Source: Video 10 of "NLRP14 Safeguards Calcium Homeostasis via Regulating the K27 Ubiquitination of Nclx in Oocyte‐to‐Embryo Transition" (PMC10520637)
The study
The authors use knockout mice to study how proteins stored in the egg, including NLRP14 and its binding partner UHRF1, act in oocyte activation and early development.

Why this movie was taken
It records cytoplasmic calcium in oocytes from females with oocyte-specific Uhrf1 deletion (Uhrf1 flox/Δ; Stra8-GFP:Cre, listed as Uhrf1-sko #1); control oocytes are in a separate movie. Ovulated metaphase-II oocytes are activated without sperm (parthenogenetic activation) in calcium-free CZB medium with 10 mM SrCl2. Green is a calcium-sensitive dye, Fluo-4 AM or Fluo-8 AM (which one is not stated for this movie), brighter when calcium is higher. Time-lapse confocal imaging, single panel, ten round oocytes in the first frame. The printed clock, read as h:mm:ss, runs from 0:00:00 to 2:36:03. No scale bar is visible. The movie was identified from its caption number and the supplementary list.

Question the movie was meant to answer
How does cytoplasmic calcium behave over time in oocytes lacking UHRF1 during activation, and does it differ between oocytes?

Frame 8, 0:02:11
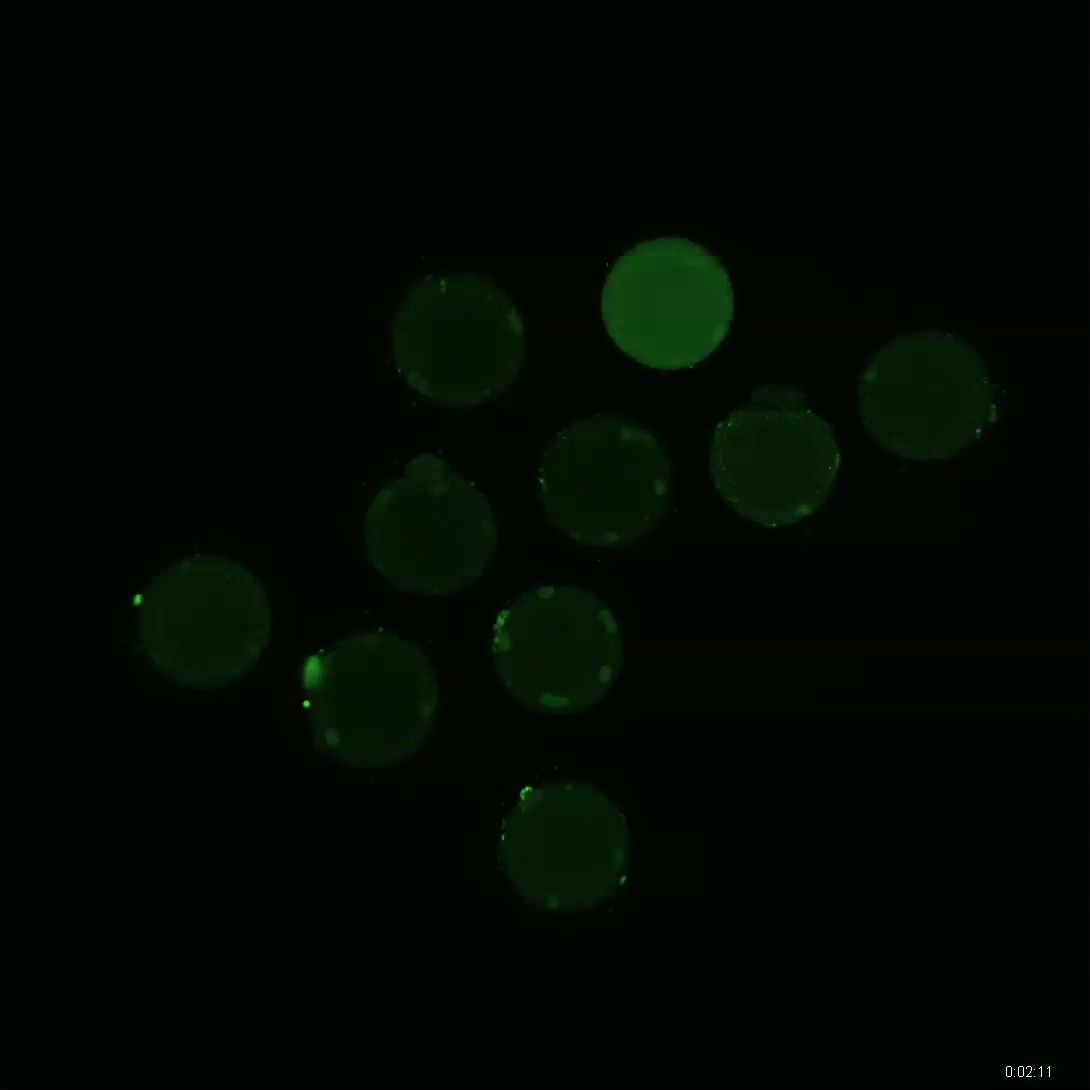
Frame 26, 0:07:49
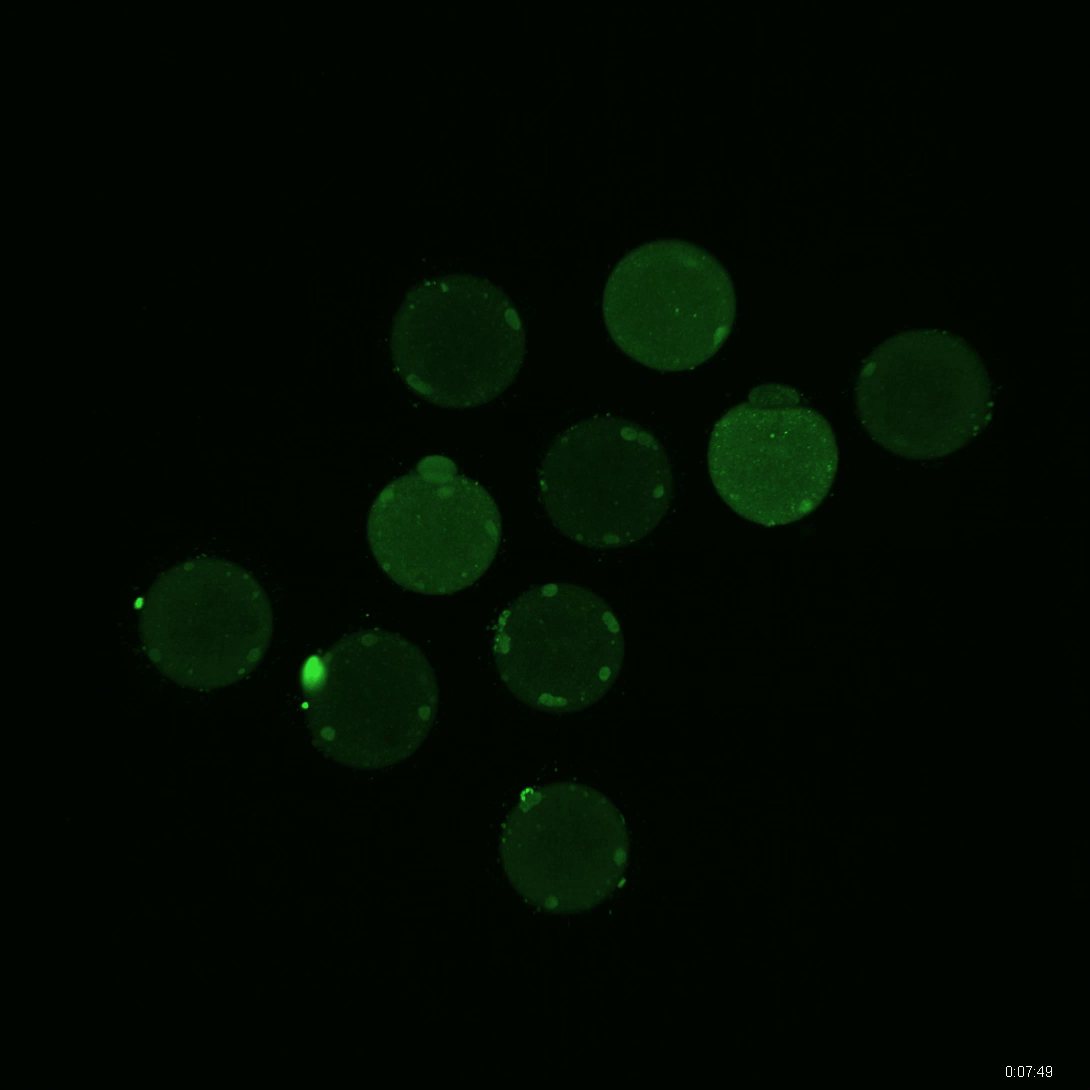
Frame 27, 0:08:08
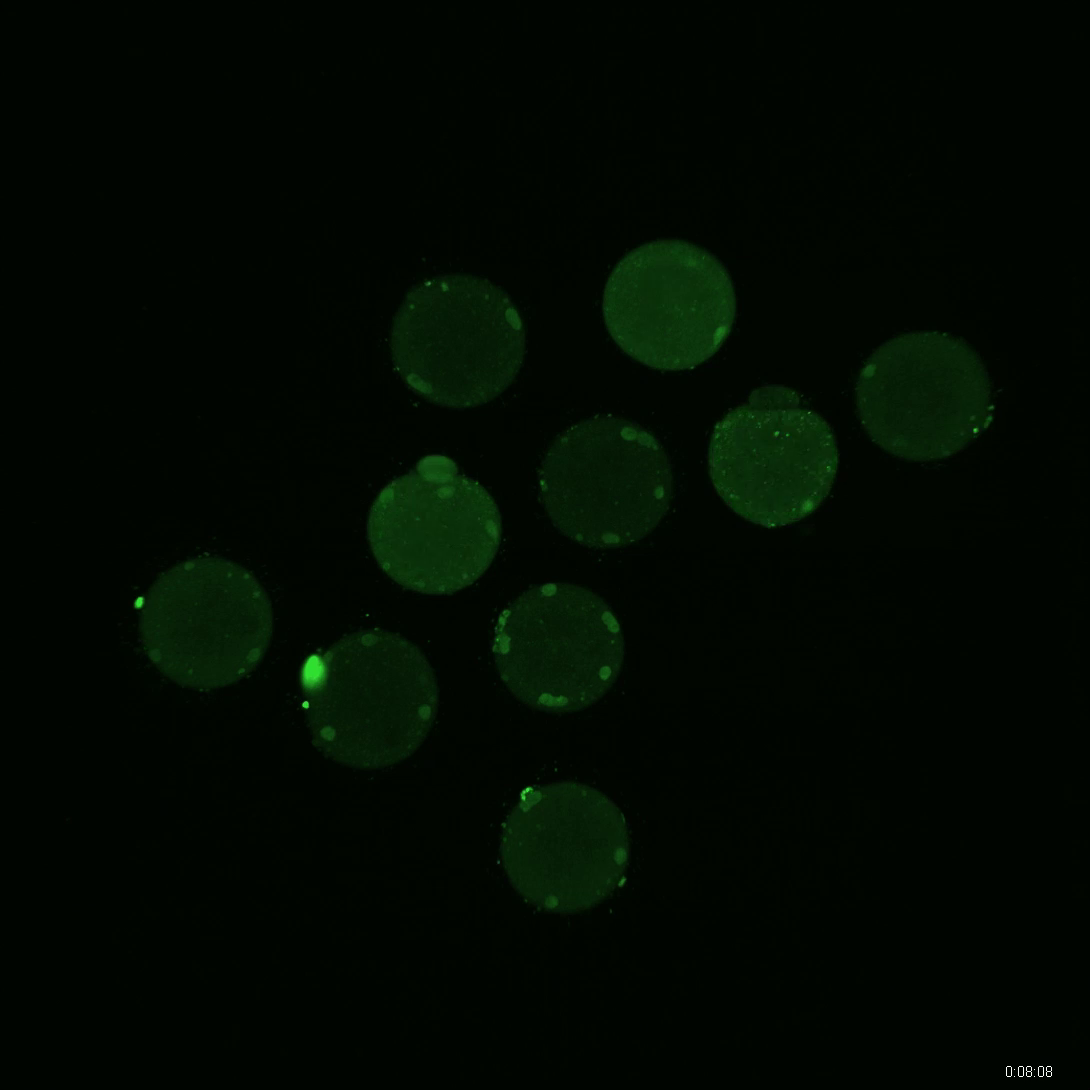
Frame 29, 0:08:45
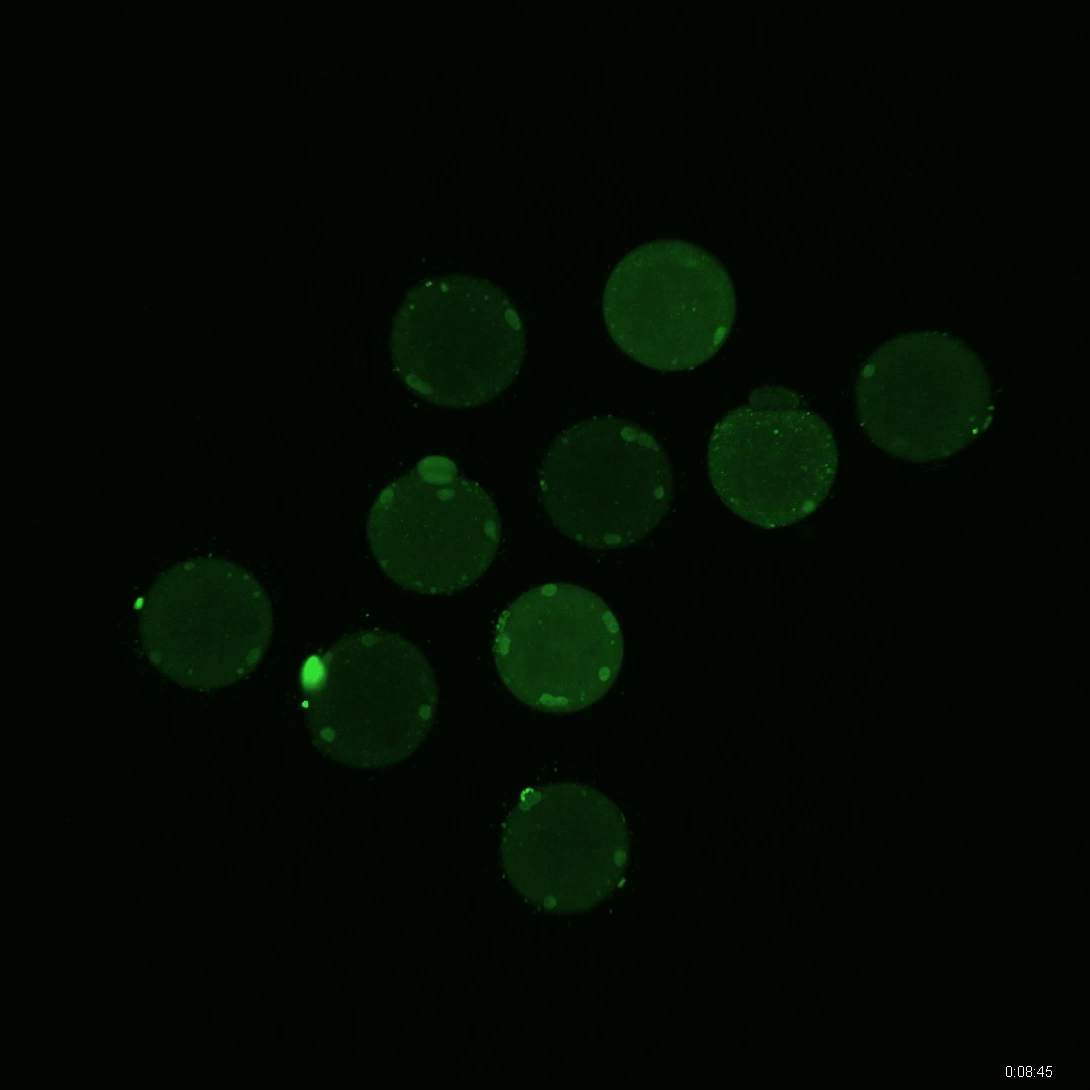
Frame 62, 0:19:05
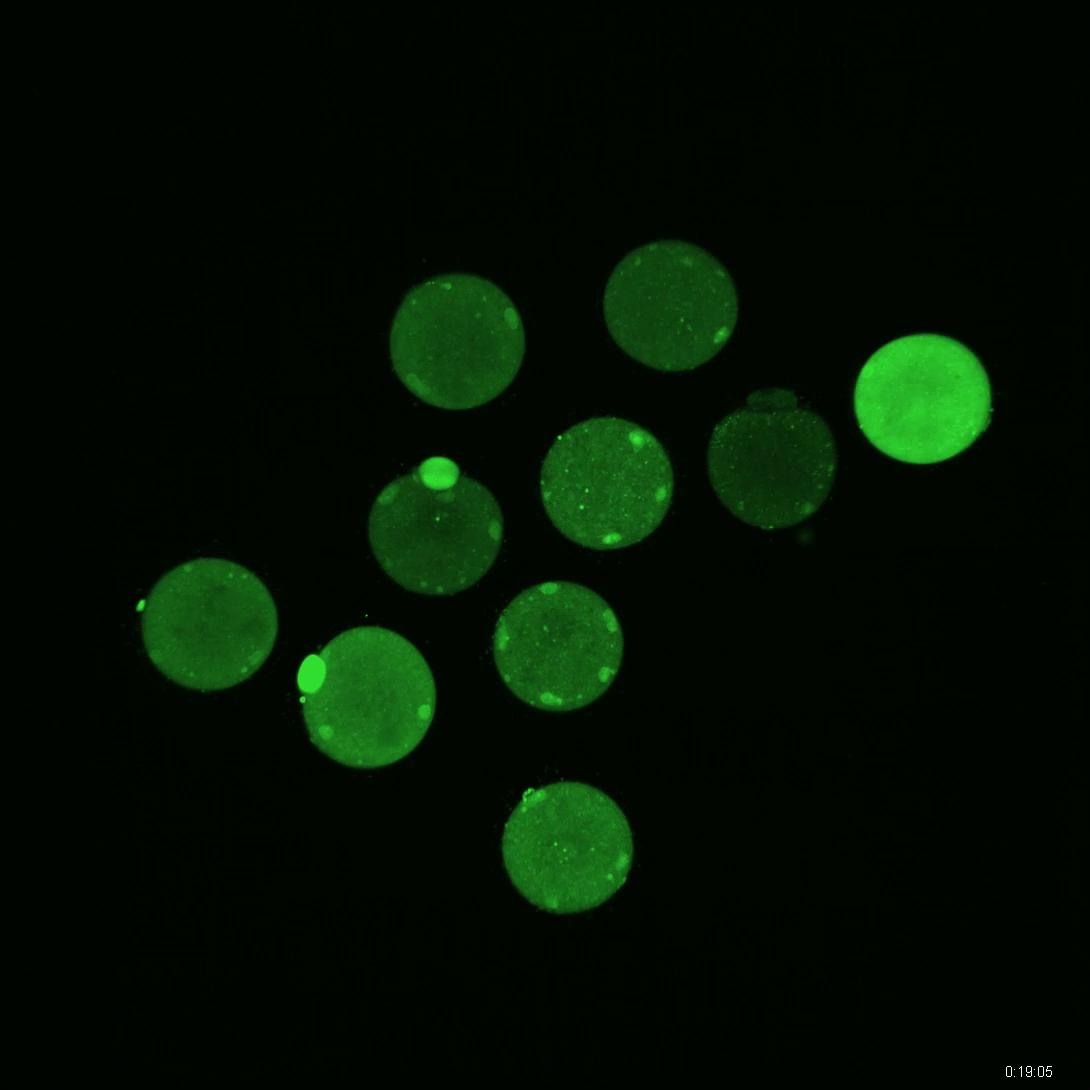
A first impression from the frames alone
The eggs that fire first never become the strong dischargers. Seen: the first four eggs to respond, by 0:08:45, keep modest, unsaturated peaks to the end. All five eggs that later saturate (top-left, rightmost, leftmost, lower-left, lowest) fired later, and four of them also had long early elevations. The central egg is the only late starter that stays modest. Inference: a low trigger threshold may make eggs release early and often, so they never accumulate a large strontium load, whereas late eggs fill further before release. The alternative is dye: a heavily loaded egg is more buffered, so it fires later and clears more slowly, and it also looks brighter. The higher resting signal of the strong group fits that, but the speckled egg, brightest at time zero, still fired early. The grouping was made after seeing the data.

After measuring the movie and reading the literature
Early-firing eggs stay dimmer, in one movie only
In this one recording of ten mouse eggs, those that responded to strontium soonest ended with dimmer calcium flashes, but the rule fails in the paper's three other recordings that could be tested, and much of the difference is in each egg's overall brightness.

Strontium makes mouse eggs release calcium in repeated bursts. The first reader saw that the Uhrf1-deleted eggs that fired first never became the brightest, and suggested that easily triggered eggs release before their stores can fill. The tests that could prove a store mechanism (store content, a ratiometric sensor, lower gain) cannot be run on these files.

In raw brightness the pattern is there. Onsets run from 1.9 to 18.8 min; 0 of the 4 earliest eggs and 5 of the other 6 fully saturate, and onset follows late peak (rho 0.80, p 0.006). But 2 of the 4 early eggs come near the display ceiling late on, and a saturating and an unsaturated egg both fire at 9.7 min.

The rule fails in 3 of 3 other testable movies. In controls, 3 of the 4 earliest eggs saturate; in the second Uhrf1 movie 2 of 4 do, including the very first to fire. Onset against late peak is rho 0.11 (control, n=9), 0.25 (Uhrf1 Video 11, n=7) and -0.07 (Nlrp14-null, n=8); none is significant. Samples are small, so a weak link could be missed.

Within the main movie, what differs is largely overall brightness. Between 47 and 72 min the 7 unclipped eggs all rise 2.1 to 2.5 fold, unrelated to onset (rho -0.25), and peak tracks base (rho 0.955). A control egg that never fires still brightens from 15 to 73, so brightness is not release.

Several results cut against a simple dye story. Starting brightness does not predict onset (rho 0.31). Matched by transient number rather than clock time, fold tends to rise with onset for the fourth and fifth transients (rho 0.63 and 0.71). Those eggs are compared at later times, when fold is higher within single eggs too, so the trend is unsettled. Proportional scaling also breaks down in the other two movies. Dye load is therefore an inference; a difference in resting ion level would look the same.

The paper's own traces for this experiment (Fig. 6D), and Figs 4G, 7C and S5, show single eggs and make no such comparison. Spread of onset and long first rises under strontium are already described, with traces normalised to F0 (PMC7846092).

I conclude that the grouping is an after-the-fact split of ten eggs, in which brightness lines up with onset and a display ceiling sharpens the contrast (about 70%). That the rule does not hold across these recordings is the firmer part.

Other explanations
1. Low trigger threshold prevents store loading (first reader): about 7%. For: raw ranking; number-matched fold at transients 4-5 (0.63, 0.71), and in control Video 9 raw rise tracks onset for transients 1, 2 and 4 (rho 0.80, 0.75, 0.94), though later transients also occur at later, brighter times. Against: same-window fold flat; in Video 11 the first firer becomes a full saturator; 3 of 4 earliest control eggs saturate. Store content was not measured.
2. Dye buffering delays firing in heavily loaded eggs: about 13%. For: pre-firing slope tracks onset (rho 0.80) and peak (0.85), though over only a few frames in early eggs; starting brightness tracks onset in Video 9 (rho 0.71, p 0.03). Against: starting brightness does not in the main movie (0.31) and goes the other way in Video 11 (-0.55, p 0.20).
3. Truly higher resting ion level in late eggs: about 10%. For: floor-onset rho 0.91. Against: floor-onset is -0.08 in Video 9 and -0.58 in Video 11. Cannot be told from dye.

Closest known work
Nearest: PMC7846092 (passages opened). Mouse eggs in Sr2+: first transient at once or within about 10 min, first rise long, up to 1 h in some eggs; single-wavelength traces there are normalised as F/F0. Same: spread of onset, long first rise, need to normalise. Differs: no onset-versus-later-height comparison in the passages read. PMC10723796 (passages opened): store release under zinc chelation; no such comparison in the passages read. PMC8601230, PMC4726220, PMC5687696: search openings only. What is left as new: only the raw onset ranking in ten eggs of one movie, which does not repeat.

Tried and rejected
Tests that the claim needs but cannot be run here: ratiometric or encoded sensor, several dye loads, lower gain, direct store content. Late peak/floor against onset (rho -0.91) rejected: five eggs are clipped, which forces low ratios. My automatic first-elevation duration was wrong for shifted baselines (for example 143.9 min for top-left); plateaus were read from traces instead. Video 9 egg 1 was first given onset 22.2 min; its trace rises from about 11 min, making it the earliest control egg, and it does not fully saturate (197). Recomputed: rho moves from -0.25 to 0.11, still null. Near-duplicate frames (about 160 each in Videos 9, 10, 11) limit timing to a frame or two. Same-window tests in Video 11 had too few unclipped eggs (4 and 3). With 7-9 eggs per test movie, a weak link could be missed.

